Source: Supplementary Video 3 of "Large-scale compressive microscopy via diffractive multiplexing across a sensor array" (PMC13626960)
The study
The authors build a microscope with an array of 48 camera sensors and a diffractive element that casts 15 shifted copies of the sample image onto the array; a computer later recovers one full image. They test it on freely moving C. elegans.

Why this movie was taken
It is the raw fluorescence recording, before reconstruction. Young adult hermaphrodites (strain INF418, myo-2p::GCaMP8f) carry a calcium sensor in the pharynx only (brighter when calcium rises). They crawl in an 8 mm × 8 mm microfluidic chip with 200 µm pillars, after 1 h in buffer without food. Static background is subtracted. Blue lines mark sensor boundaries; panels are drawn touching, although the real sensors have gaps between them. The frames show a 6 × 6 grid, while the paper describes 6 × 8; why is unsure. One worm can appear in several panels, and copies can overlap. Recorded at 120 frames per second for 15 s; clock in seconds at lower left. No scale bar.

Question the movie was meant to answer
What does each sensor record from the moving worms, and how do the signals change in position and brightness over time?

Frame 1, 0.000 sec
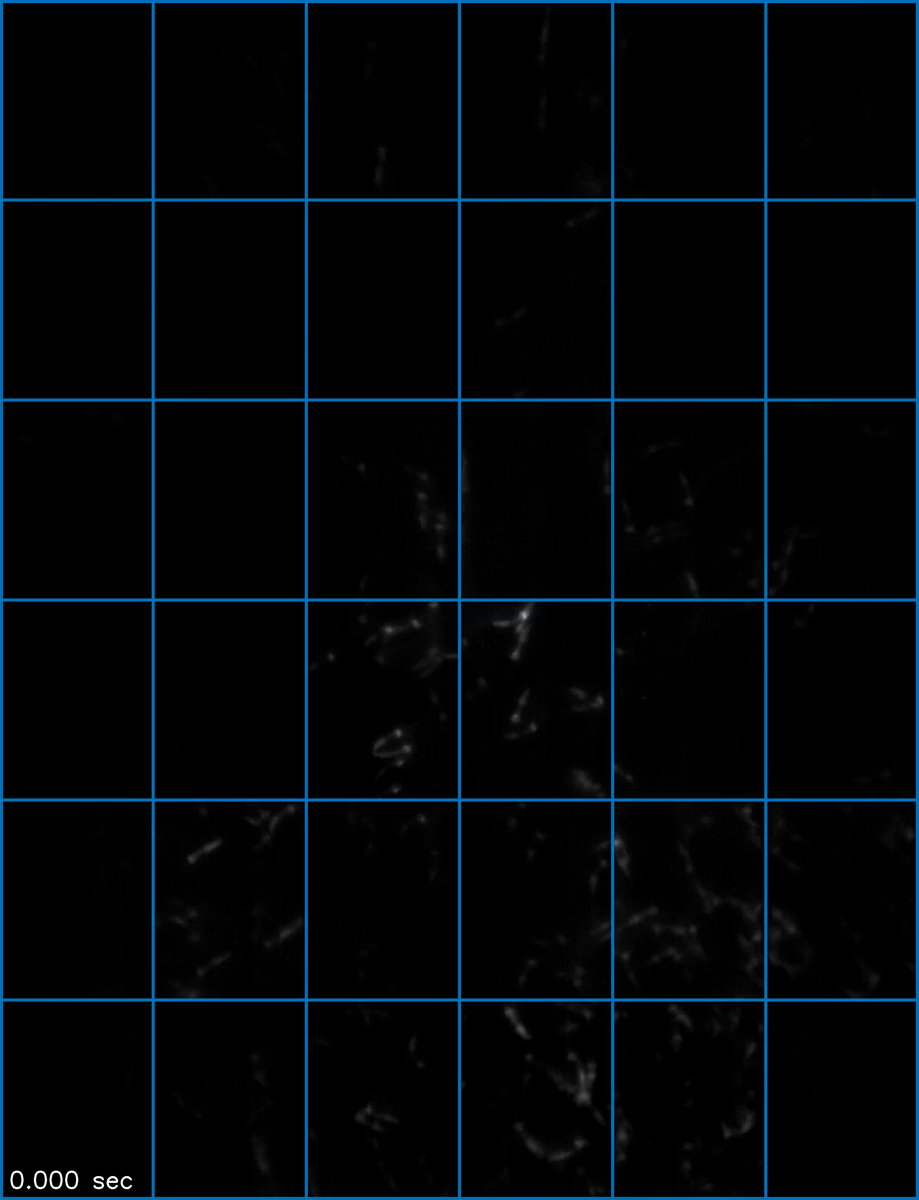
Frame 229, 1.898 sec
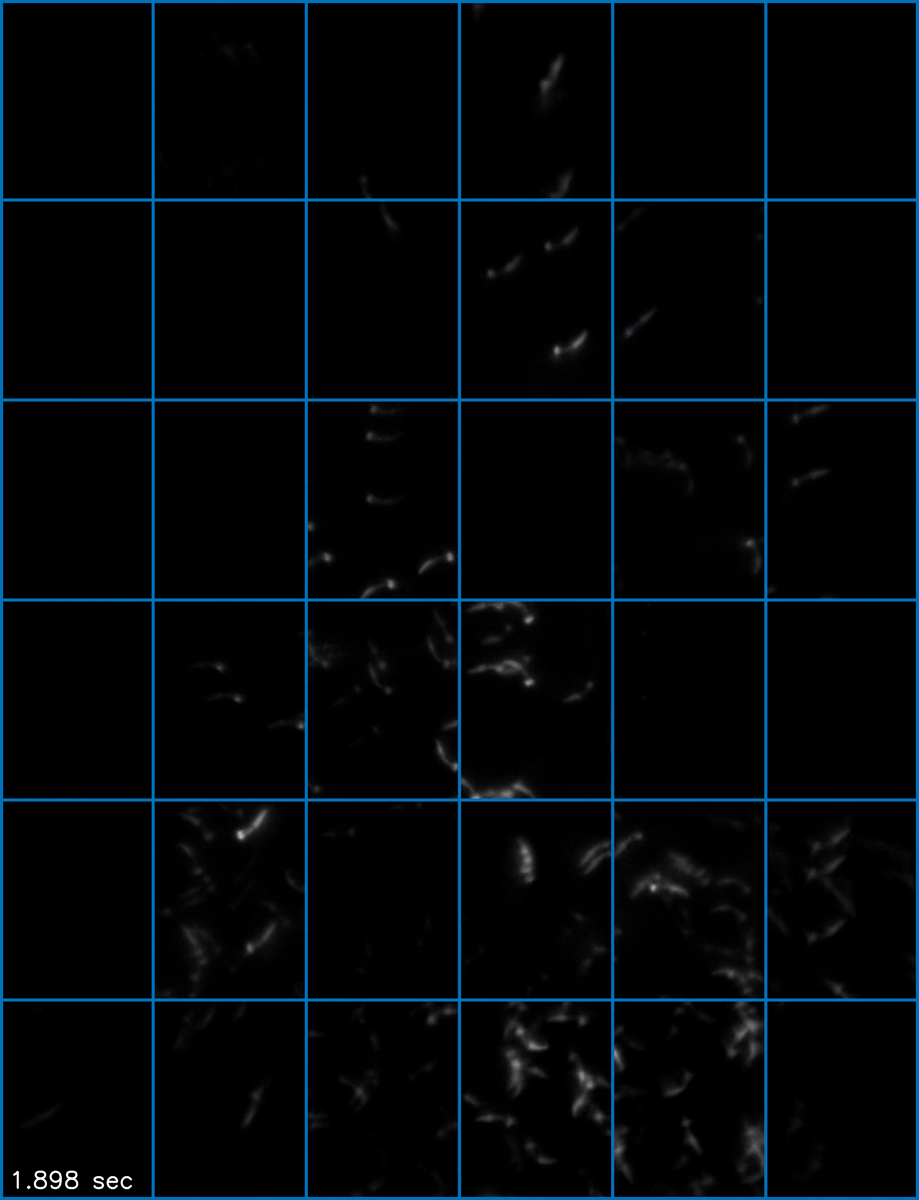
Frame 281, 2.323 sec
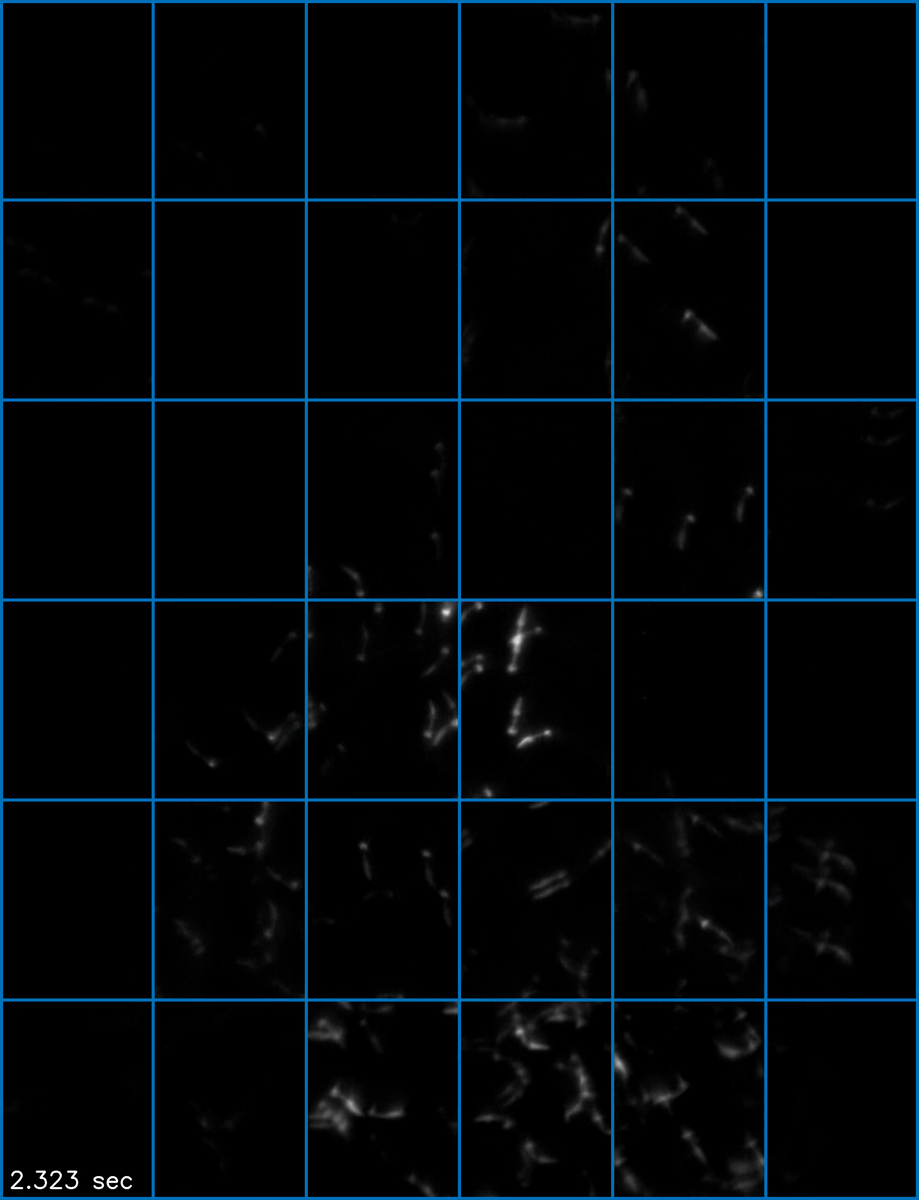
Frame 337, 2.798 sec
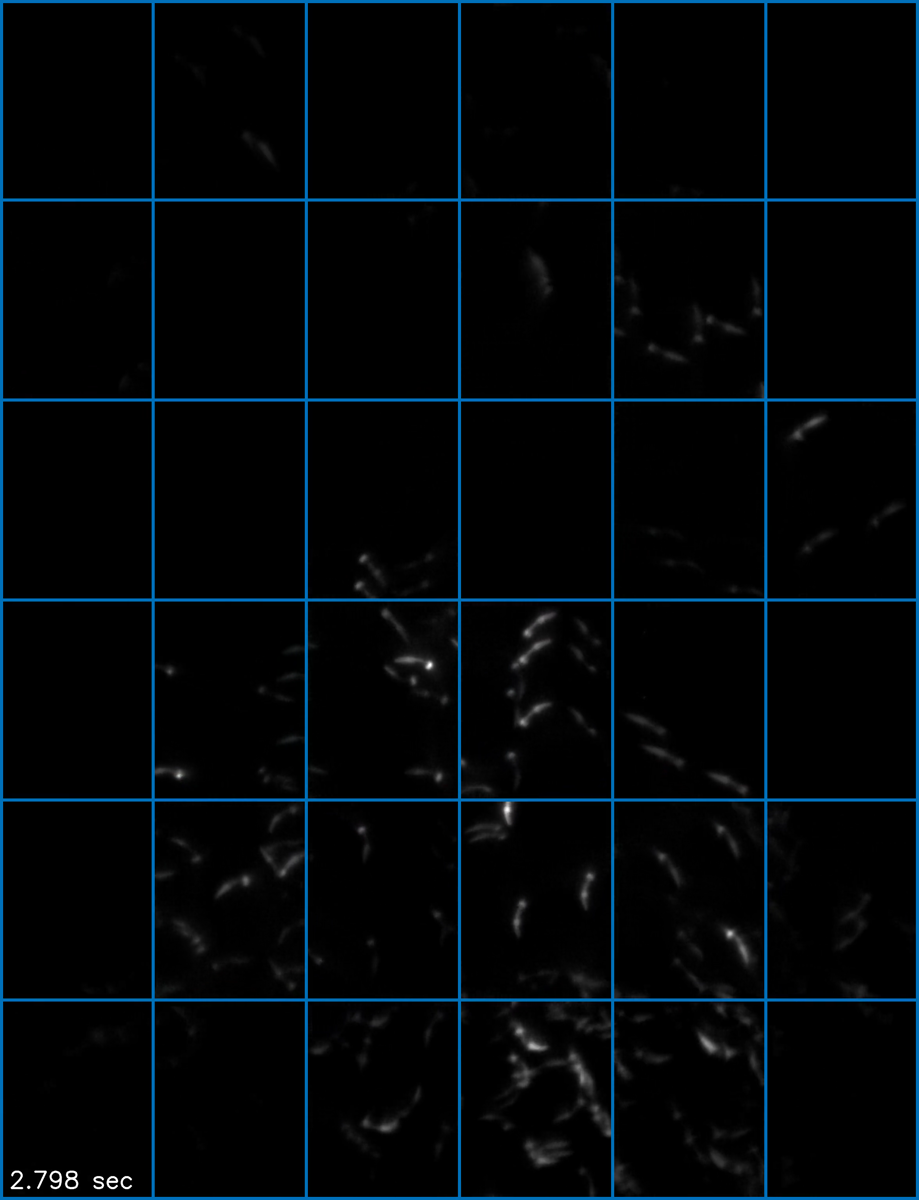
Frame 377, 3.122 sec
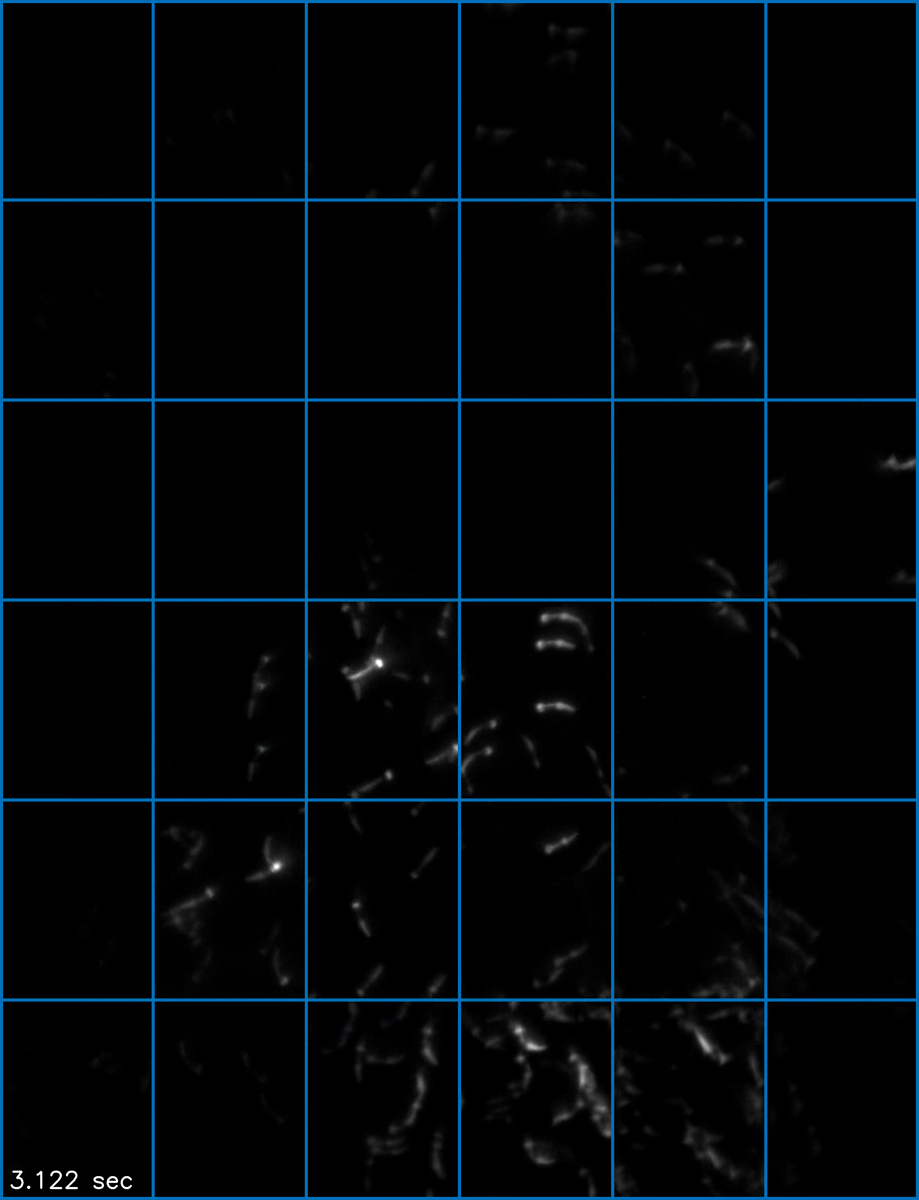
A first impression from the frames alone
Pharynges and heads start quiet together, then pumping recruits worm by worm within about 0.6 s. Seen in the movie (note 1): no pharynx changes for about 0.2 s, one pharynx after another starts pulsing between 0.2 and 0.8 s, and most heads turn little until about 0.6 s. Separate animals should not share a silent start unless something common reset them. Established elsewhere: short-wavelength light stops pumping, and a burst can follow. Inference: excitation light, or a mechanical jolt at recording start, paused both motor systems, and the staggered latencies are individual recovery times. Light onset is not recorded, so the trigger is unknown.

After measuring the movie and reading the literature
Quiet worms start pumping within about a second
When this blue-light recording begins, the throat muscles of all 11 worms that can be followed are silent, and each then starts pulsing at its own moment between 0.18 and 1.0 s while movement builds up; something at the start of the recording, possibly the light, seems to have set them off, but the cause was not tested.

What is seen. At the first frame of this one recording the pharynx is silent in 11 of 11 worms that can be followed, and then they join in one at a time. First pulses begin between 0.175 and 1.025 s, ten of the eleven by 0.775 s. From 1 to 7 s about three are flat at once and never more than seven. A stricter common-clock test is weaker, 1% for the earliest onset and 7% for the median. Heads turn about 10 degrees per 0.2 s at first and about 31 degrees after 1.2 s, rising in 9 of 9 worms measurable at the start; one poorly imaged worm runs the other way. Displacement in the raw video triples by about 1.25 s. The first reader was right, except that heads are slow rather than still and movement climbs over 1-2 s.

Is it the camera? No kept frames repeat, early pulses have ordinary widths, and one worm pulses while its neighbours are silent. Low initial motion is in the raw data too.

What is not tested. The cause. Lamp timing is not given in the passages read, and there is no dark period, mutant or second fluorescence recording. The simplest shared cue is the 480/40 nm lamp coming on at or just before frame 1. Ten of eleven worms dim at first, but later quiet stretches dim more, so that cannot date the light. A green-light recording shows no ramp in movement, but strain, chip and contrast differ.

Arousal or pause? The first reader proposed that light paused active worms. Eight of eleven show no clear tail of an earlier pulse, which favours worms already quiet and then roused (about 50%). Three fall by 34-62% and may have pumped just before the file began, so a pause remains possible (about 25%).

What is known. The nearest paper opened shows inhibition first, then burst pumping; another shows blue-evoked speeding through LITE-1. PharaGlow found no effect of its excitation light on mean pumping, which counts against a strong effect. What is left as new is the sub-second start from silence in starved worms. The source paper's legend says Fig. 4e plots these traces; that figure could not be opened, and the text read does not comment on the start. The 2015 papers on light and pumping were not opened.

Decisive test: watch pumping under infrared before stepping on blue light, in fed and starved wild type and lite-1; gur-3 mutants. If starved worms pump before the light and stop, arousal is wrong; if mutants start alike, light sensing is not the trigger.

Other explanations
A. Light paused active worms and latencies are recovery times (first reader). About 25%. For: inhibition then burst is established for 365/436 nm; three worms show falls that could be pulse tails. Against: 8 of 11 show no clear tail, so light would have to precede the file by some tenths of a second; no worm is seen stopping; slow-then-faster movement resembles LITE-1 escape.
B. Mechanical or flow disturbance at recording start. About 12%. For: would also synchronise animals. Against: no image jolt seen in the first frames; no ramp in the green recording (different chip and strain, so weak). Not tested directly.
C. Chance alignment of independent pauses. About 4%. Against: 3e-7 product, never more than 7 of 11 flat in 1-7 s, movement rises too. For: the common-clock test of the median wait gives 7%.
D. Video artefact (slowed or repeated frames, smoothing, background subtraction). About 3%. Against: no exact repeats, ordinary pulse widths, frames reconstructed separately, low motion also in raw data.
E. Dimness hides pumping. About 2%, chiefly worms 6 and 12; several others have clear steady signal and first pulses of ordinary height.
F. Arousal spreading by contact between worms. About 3%. Not tested.

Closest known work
NEAREST OPENED: PMC8331187 (Sando 2021): short-wavelength light quickly stops pumping, then burst pumping and spitting; muscle calcium imaged. Same: light-driven change of pumping. Differs: 365/436 nm, inhibition first. Left as new: 11 of 11 food-deprived worms going from silence to pumping within 0.18-1.0 s of the start of a 480 nm recording, cause untested.
PMC12135013 (2025, opened): 470 nm, 1 mW/mm2, LITE-1-dependent speeding up. Same: colour band, acceleration. Differs: locomotion only in the passages read.
PMC9462848 (PharaGlow 2022, opened): population pumping, starvation, light checks; excitation light did not alter mean pumping, some effect on velocity. Differs: no first-second latencies in the passages read. Counts against a strong light effect on pumping, though at 500 nm and on food.
PMC11457936 (GCaMP8f paper cited for the strain, opened): same reporter; no light-onset response in the passages read.
PMC4791602 (Trojanowski 2016, opened): none of the light or food-absence terms found.
PMC13110406 (2026, abstract only): blue/UV rouses ivermectin-paralysed worms via LITE-1.
Bhatla & Horvitz 2015: known only as cited, not opened.

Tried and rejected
Slowed or repeated frames: rejected. Whole-field brightness as onset measure: not used, it mixes worms and falls about five-fold from its peak by 15 s. Frame difference alone for motion: inflated by dimming, so axis angle and displacement added. Video 2 as motion control: rejected, zoom-out. Early dimming as proof of light onset: rejected, since later quiet stretches decline more and the dim-pixel test is biased by its own selection. The 3e-7 product is not a p value: it assumes independence and takes 1-7 s as baseline; a check gives 0.5-7%. An earlier draft said eight worms dimmed by 3-15% and then flattened; the correct count is seven, and only two of seven printed traces clearly level off.

